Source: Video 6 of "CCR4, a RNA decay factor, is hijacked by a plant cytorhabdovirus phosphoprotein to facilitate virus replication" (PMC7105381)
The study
The authors express tagged viral and host proteins in Nicotiana benthamiana leaves by infiltration with Agrobacterium, and use imaging, binding and replication assays to test how CCR4, an enzyme that shortens mRNA poly(A) tails, relates to BYSMV proteins and infection.

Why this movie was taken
It accompanies still images of leaf epidermal cells expressing three fluorescent fusions together with the viral phosphoprotein P. The printed label reads CFP-N+P-flag+L-mCherry+CCR4-GFP: viral nucleoprotein N (CFP), viral polymerase L (mCherry) and barley CCR4 (GFP); P carries a Flag tag and is not fluorescent. Single panel, laser scanning confocal, channels merged; the display colours are not stated, but are probably blue for CFP, red for mCherry and green for GFP. The printed clock runs from 0 to about 1 min 32.5 s; the general methods give 3 s per frame, which may not apply exactly here. Scale bar 20 µm.

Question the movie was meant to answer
In living cells that also express P, where are N, L and CCR4 relative to one another, and does their distribution change over time?

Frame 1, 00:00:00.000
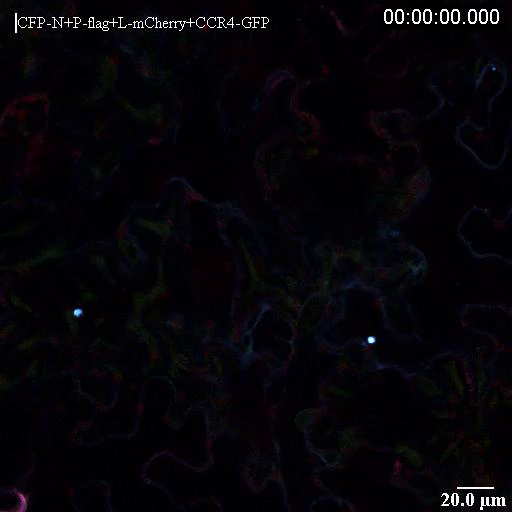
These are leaf epidermal pavement cells, each with a large vacuole that presses a thin, streaming layer of cytoplasm against a lobed wall. Cytorhabdoviruses replicate in the cytoplasm: N coats the viral RNA, L is the polymerase, and P bridges the two and keeps N soluble. For this virus, other work in the same leaf cells found that P by itself condenses into liquid-like granules and draws in N and L, which stay diffuse without it [PMC8887900]. CCR4 trims mRNA poly(A) tails in the cytoplasm. The experiment asks whether CCR4 shares a compartment with N and L when P is present, and whether that compartment moves, fuses or exchanges material.

At the start, the viral proteins are already concentrated in a few compact bodies. Two intense, rounded bodies about 4 µm across lie in separate places, and a much smaller spot sits in the peripheral cytoplasm of another cell. CFP-N appears strong in the large bodies, and their merged signal suggests that CCR4-GFP and L-mCherry are there too, though saturation and CFP–GFP spillover prevent proof from the merge. The remaining cytoplasm is dim, with faint CFP-N tracing the cell edges. That layer covers far more area than the bodies, so N is highly concentrated in the bodies but much of it may still be diffuse. P is invisible, so its role as scaffold here is inferred. One frame cannot show whether the bodies are fluid.

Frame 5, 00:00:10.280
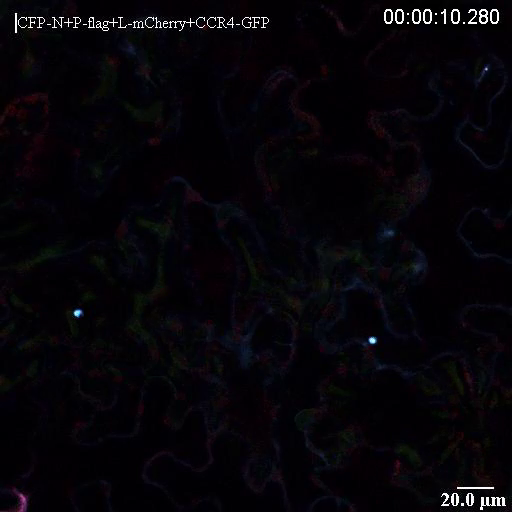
The cytoplasm keeps streaming and rearranging while the large viral bodies hold together and barely travel. Over about 10 s, the faint N-containing strand along the edge of one central cell fades and spreads into a diffuse patch, and another hazy cytoplasmic patch nearby brightens. Actomyosin-driven flow through the thin cortical layer is the likely cause, although cytoplasm moving in or out of the optical section would look similar.

The two large bodies keep their rounded form and size, and the one at the central cell's margin shifts by less than 1 µm. Their bulk, or tethering or confinement between vacuole and wall, may hold them back. The much smaller spot in the neighbouring cell appears about 4 µm farther along its cytoplasm, roughly 0.4 µm/s if it is the same particle, so it is probably carried by the flow. N, and the merged L and CCR4 signal, stay concentrated in the large bodies. No fusion or splitting is visible, so their fluidity remains untested.

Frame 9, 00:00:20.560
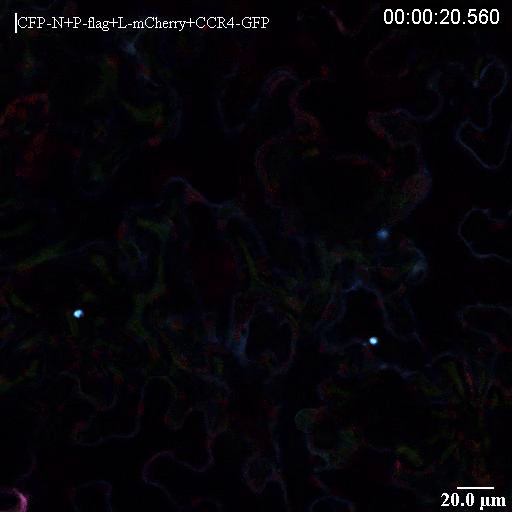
A third N-rich body probably drifts into the optical section, carried by streaming cytoplasm. Near the upper edge of the central cells, a hazy CFP-N patch gives way to a rounder, more compact spot 3–4 µm away, still much dimmer than the two large bodies. N could instead be condensing there, but a preformed body coming into focus is the simpler explanation over 10 s. Fainter signal in the L and CCR4 channels rises at the same place, so it may already carry all three proteins, though spillover from CFP could account for part of this.

Cytoplasm also redistributes around a nearby vacuolar space: a fine strand crossing it disappears, and the N-containing patch beside it narrows into a band along its edge. The small spot that was travelling in the neighbouring cell is gone, more likely carried out of the section than dissolved. The two large bodies keep their size, shape and merged signal, and move less than 1 µm, which strengthens the case that something holds them back while the cytoplasm around them flows.

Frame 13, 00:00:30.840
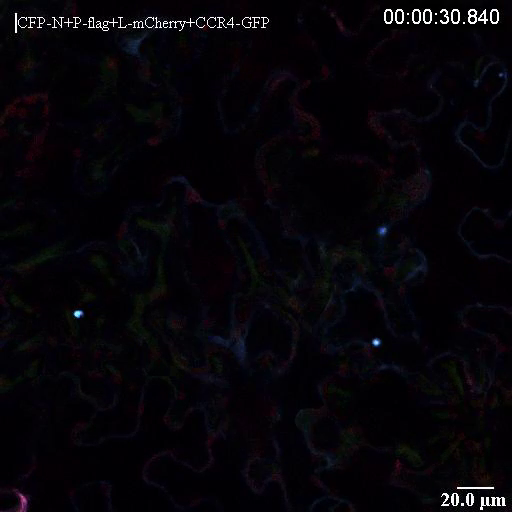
The large viral bodies are mobile, not fixed. The one at the central cell's margin moves nearly 2 µm in about 10 s, while the other large body stays almost in place, so restraint seems local and loose, weakening the earlier case for firm anchoring. Streaming cytoplasm or a drifting strand probably pushes it; the N-containing cytoplasm in a cell beside it also spreads sideways from a patch into a wider wedge.

The dimmer third body shifts about 2 µm and looks more compact. Its N, L and CCR4 signals all rise at the same place, as expected if a preformed body is moving further into focus, though condensation cannot be excluded. Its merged signal leans toward N because the N signal rises most, not because CCR4 has left it; the large bodies look whiter partly because their N signal is saturated.

A tiny N-rich spot appears at the edge of the same pavement cell in which the small spot was travelling earlier. It may be the same particle brought back into the section or another one. The faint speck beside the marginal body is no longer distinct, but nothing shows that it fused.

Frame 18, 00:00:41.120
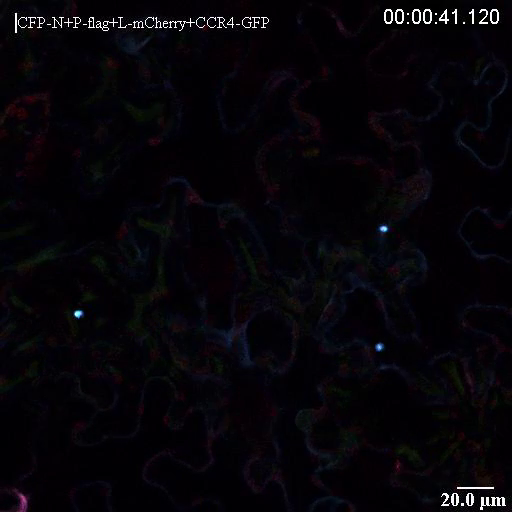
The third body turns out to be a viral body much like the other two, and it has now probably moved fully into the optical section. In one 10 s step it shifts only about 1 µm but becomes compact and nearly as bright as its neighbours, with a merged signal like theirs. Its earlier N-leaning hue was therefore probably an effect of focus and of its lower brightness. Rapid recruitment of N, L and CCR4 is possible, but less likely at this speed.

The body at the central cell's margin does the reverse: it travels about 3 µm, its largest step so far, and dims a little further in all three signals, probably by drifting partly out of focus. Bleaching would not brighten one body while dimming another. The remaining large body barely moves, so mobility still depends on local surroundings.

Streaming also reshapes the N-containing cytoplasm beside the central vacuolar space into a band along its rounded edge, and the tiny spot at the edge of the other pavement cell disappears, probably carried out of section.

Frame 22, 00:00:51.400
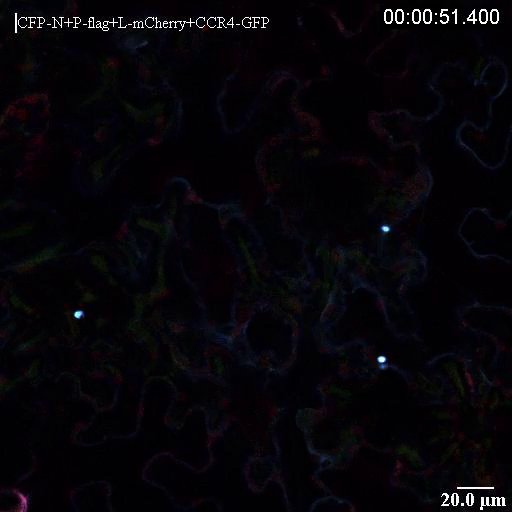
The viral body at the central cell's margin is now carried along by the cytoplasm: it travels about 7 µm in 10 s, twice its previous step, at an average of at least 0.7 µm/s. Actomyosin streaming could readily move it this fast; organelles and inert tracer bodies in leaf cells of this species average 0.6–1.5 µm/s [PMC4591342]. Its steps have lengthened over three intervals, as if local restraint has given way. It also regains its brightness, supporting the earlier view that it had dimmed by leaving focus. Its merged signal travels as one compact unit, as expected if N, L and CCR4 share a body, though spillover still limits proof.

A smaller, dimmer spot now lies about 4 µm from its centre, on the N-containing peripheral cytoplasm. The spot shows clear N and CCR4 signals and a weaker L signal, like the third body when it was dim, while the large body keeps its own full N signal. A small second viral body that the large one has met, or a fragment of it, would fit; an offset between channels alone would not. Neither fusion nor fission is shown.

The third body shifts only about 1 µm and the remaining large body stays put. Beside the central vacuolar space, the N-containing band thins and breaks into fine strands, so streaming continues there.

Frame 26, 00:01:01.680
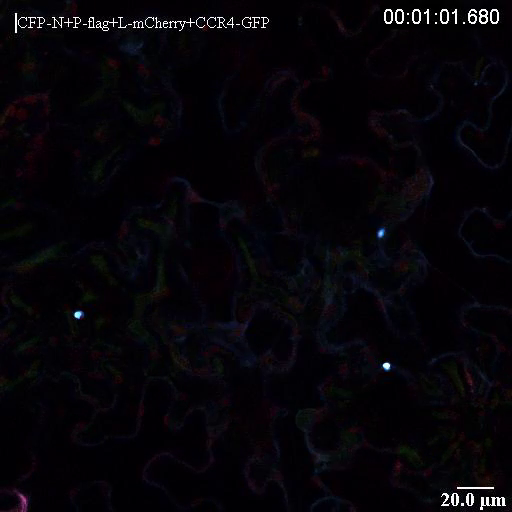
The viral body at the central cell's margin is still being carried, but more slowly: it moves about 4.5 µm in 10 s, after 7 µm in the previous step, and stays compact and bright with its merged signal intact. The small spot beside it is gone, and the body now lies on the same peripheral cytoplasm, about 2 µm from where the spot was. The large body may have absorbed it, or the spot may have been carried away or hidden against the large body; images 10 s apart cannot tell these apart, so fusion is possible but not shown.

The third body now moves more too, just over 3 µm, while dimming. It is drawn out along its path in the N, L and CCR4 signals alike, and its long axis has swung with the change of direction. Flow stretching a soft body or jerky movement during the scan could do this; a simple offset between channels could not. Its fluidity remains unproven. The remaining large body stays put.

Beside the central vacuolar space, streaming gathers the fine N-containing strands into a broader, straighter band, probably a cytoplasmic strand spanning the vacuole.

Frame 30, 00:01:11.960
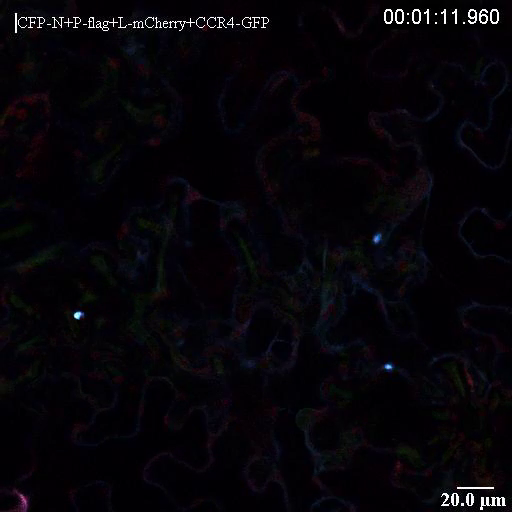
The viral bodies keep moving in fits and starts, as streaming cargo often does in plant cells. The body at the central cell's margin has nearly stopped, covering about 1 µm after steps of 7 and 4.5 µm, so its earlier release was temporary. The third body still travels about 3.5 µm and the remaining large body stays put, so local flow or confinement probably sets each one's speed.

The marginal body also dims, looks smaller and leans toward N. Because it barely moved, partial defocus explains this better than movement during scanning: CFP-N, which was saturated while the body was in focus, appears to fall less than the L and CCR4 signals. Selective loss of L and CCR4 cannot be excluded. The third body stays elongated along its path in all three signals, with L displaced about 0.6 µm ahead of N and CCR4. Flow stretching or movement during the scan remains possible, and the small lead of L may be a timing offset between channels.

Beside the central vacuolar space, the broad N-containing band disappears, while fine branched strands now cross the space, probably transvacuolar strands remodelled by actomyosin or newly in focus.

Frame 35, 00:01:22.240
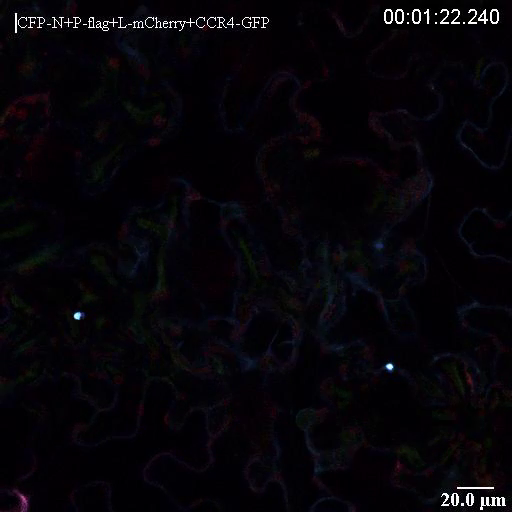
The viral body at the central cell's margin has kept its full merged signal after all. It moves less than 1 µm yet regains its size and near-white brightness within 10 s, so its earlier N-leaning dimness was almost certainly defocus. Losing and recruiting back L and CCR4 that quickly is possible but much less likely, and saturation and spillover still limit proof of co-residence.

The third body now fades to a faint, N-leaning haze while shifting about 4 µm, a pace similar to its last two steps. Streaming is probably carrying it out of the optical section, the reverse of its arrival; dispersal cannot be excluded, but its neighbour's brightening argues against general bleaching. The remaining large body stays put.

Inside the central vacuolar space, the branched strands lose their connection, leaving a straighter strand and a short stub, while N-containing cytoplasm collects at the strand's base. Transvacuolar strands are probably still being remodelled by actomyosin, or tilting through focus.

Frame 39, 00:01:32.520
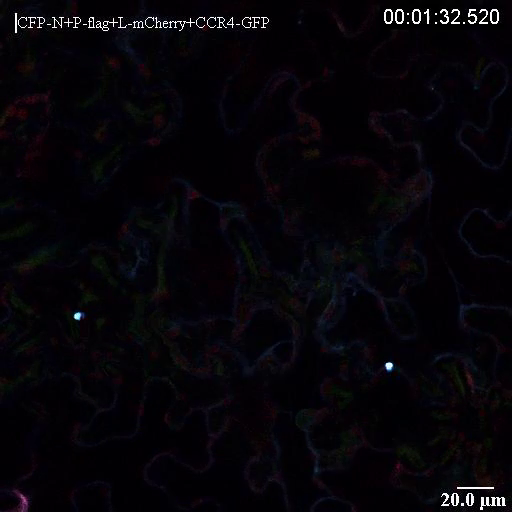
The third viral body has now left the optical section, most likely carried out by streaming: its last haze disappears with no cloud of N or smaller bodies left in its place. Dissolution cannot be strictly excluded, but this completes the gradual fade seen before. The marginal body moves less than 1 µm and looks slightly larger and brighter, probably because it lies closer to focus. The other large body stays put.

In the central vacuolar space, the separate strand and stub give way to one N-containing strand arching from the base to the side, consistent with strands swinging and joining, or with a new one entering focus.

Over about 92 s, N and the merged L and CCR4 signal stay together in compact bodies that move or rest as units, and no fusion or fission is shown. This supports a shared compartment in cells expressing P, but spillover and saturation prevent proof. Whether the compartment is liquid, and what CCR4 does there, remains untested.

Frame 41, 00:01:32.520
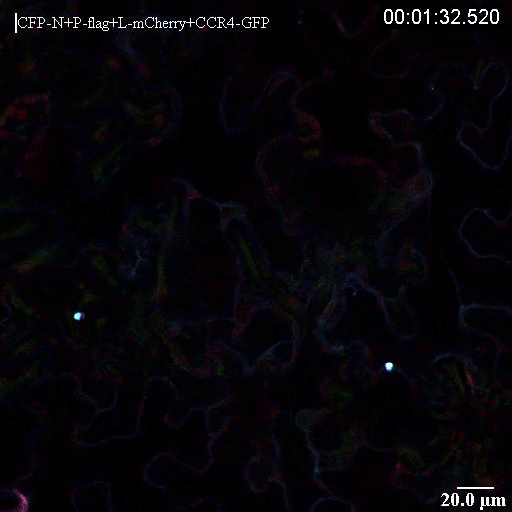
No biological time passes here: the clock still reads 1 min 32.520 s and the last image is simply held. The two remaining viral bodies, the N-containing strand arching through the central vacuolar space and the faint peripheral cytoplasm are therefore unchanged because this is the same moment, and the stillness does not mean that streaming has stopped or that the bodies have become anchored.

The evidence stays where the previous note left it. N and the merged L and CCR4 signal lie together in compact bodies in cells expressing P, and the cytoplasm probably carries those bodies about. Separate channels with spillover controls would be needed to prove that the three proteins share a body. Photobleaching one body and following its recovery would show whether its proteins exchange with the cytoplasm.

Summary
In these leaf epidermal cells, viral N gathers in a few compact cytoplasmic bodies whose merged signal suggests that L and CCR4 are there too, while faint N remains along the cell edges. P is invisible; other work on this virus in the same leaf cells found that P alone forms liquid-like granules and draws in N and L [PMC8887900], so P is probably the scaffold here. The bodies exist from 0 s, so the movie does not show their formation.

Actomyosin streaming probably moves them: in the same study's movies of P–CCR4 bodies, the bodies travel in untreated cells but are almost still after latrunculin. One body stays within about 2 µm of its start throughout. A second, at the central cell's margin, starts slowly, moves about 7 µm between 41 and 51 s, then nearly stops by 72 s, ending roughly 17 µm from its start. A third sharpens from 21 to 41 s, is bright at 51 s, fades by 82 s and is gone at 93 s, most likely passing through the optical section. Meanwhile, N-containing cytoplasm is remodelled around nearby vacuoles. A small spot beside the marginal body at 51 s is gone at 62 s, but no fusion or splitting is demonstrated.

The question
The movie answers this partly. In cells also given P, N and the merged L and CCR4 signal appear in the same compact bodies, seen in two bodies at 0 s and 93 s and in three at 51 s. The bodies change position, mainly between 31 and 82 s, but their combined signal travels with them. Temporary N-leaning appearances are better explained by focus, and by saturation of N in the brightest bodies, than by lost L or CCR4. In the nearly stationary body the L signal rises by about a third over the movie; slow focus drift could cause this, so it is not evidence of recruitment.

The merge, saturation and possible CFP–GFP spillover prevent proof that all three proteins share each body. Without a comparison lacking P, the movie cannot show that P is needed; elsewhere N and L of this virus stayed diffuse without it [PMC8887900]. The movie does not test exchange, fluidity or CCR4 activity.

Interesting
1. Bodies differ greatly in mobility: one barely moves while another runs and stops. Granules of this P protein are tethered to the ER and move along actin [PMC8887900], so local differences in ER and actin flow, or confinement, could explain this. The difference is clear; its cause here is a guess. Imaging these bodies with ER and actin markers, and asking whether stationary ones sit on still ER, would test it.

2. Visible bodies are few and large, and small ones are rare, whereas the study's movie of P with CCR4 alone shows many small ones. Merging, growth by drawing N from the cytoplasm, or different expression levels could produce this, but a single optical section may miss others. My confidence is low. Z-stacks from early expression onward, with photobleaching recovery, would separate these routes.

3. The spot near the moving body at 51 s carries N, CCR4 and weaker L signal and is gone 10 s later, with the large body about 2 µm from its place. It may be a small viral body that the large one absorbed; fusion is known for P granules [PMC8887900]. Separately, the nearly stationary body shows a persistent N-rich edge from about 51 s, which movement cannot explain, though channel misalignment or an out-of-focus neighbour could. Confidence is low. Faster, simultaneous-channel imaging with beads and single-fusion controls would test both.

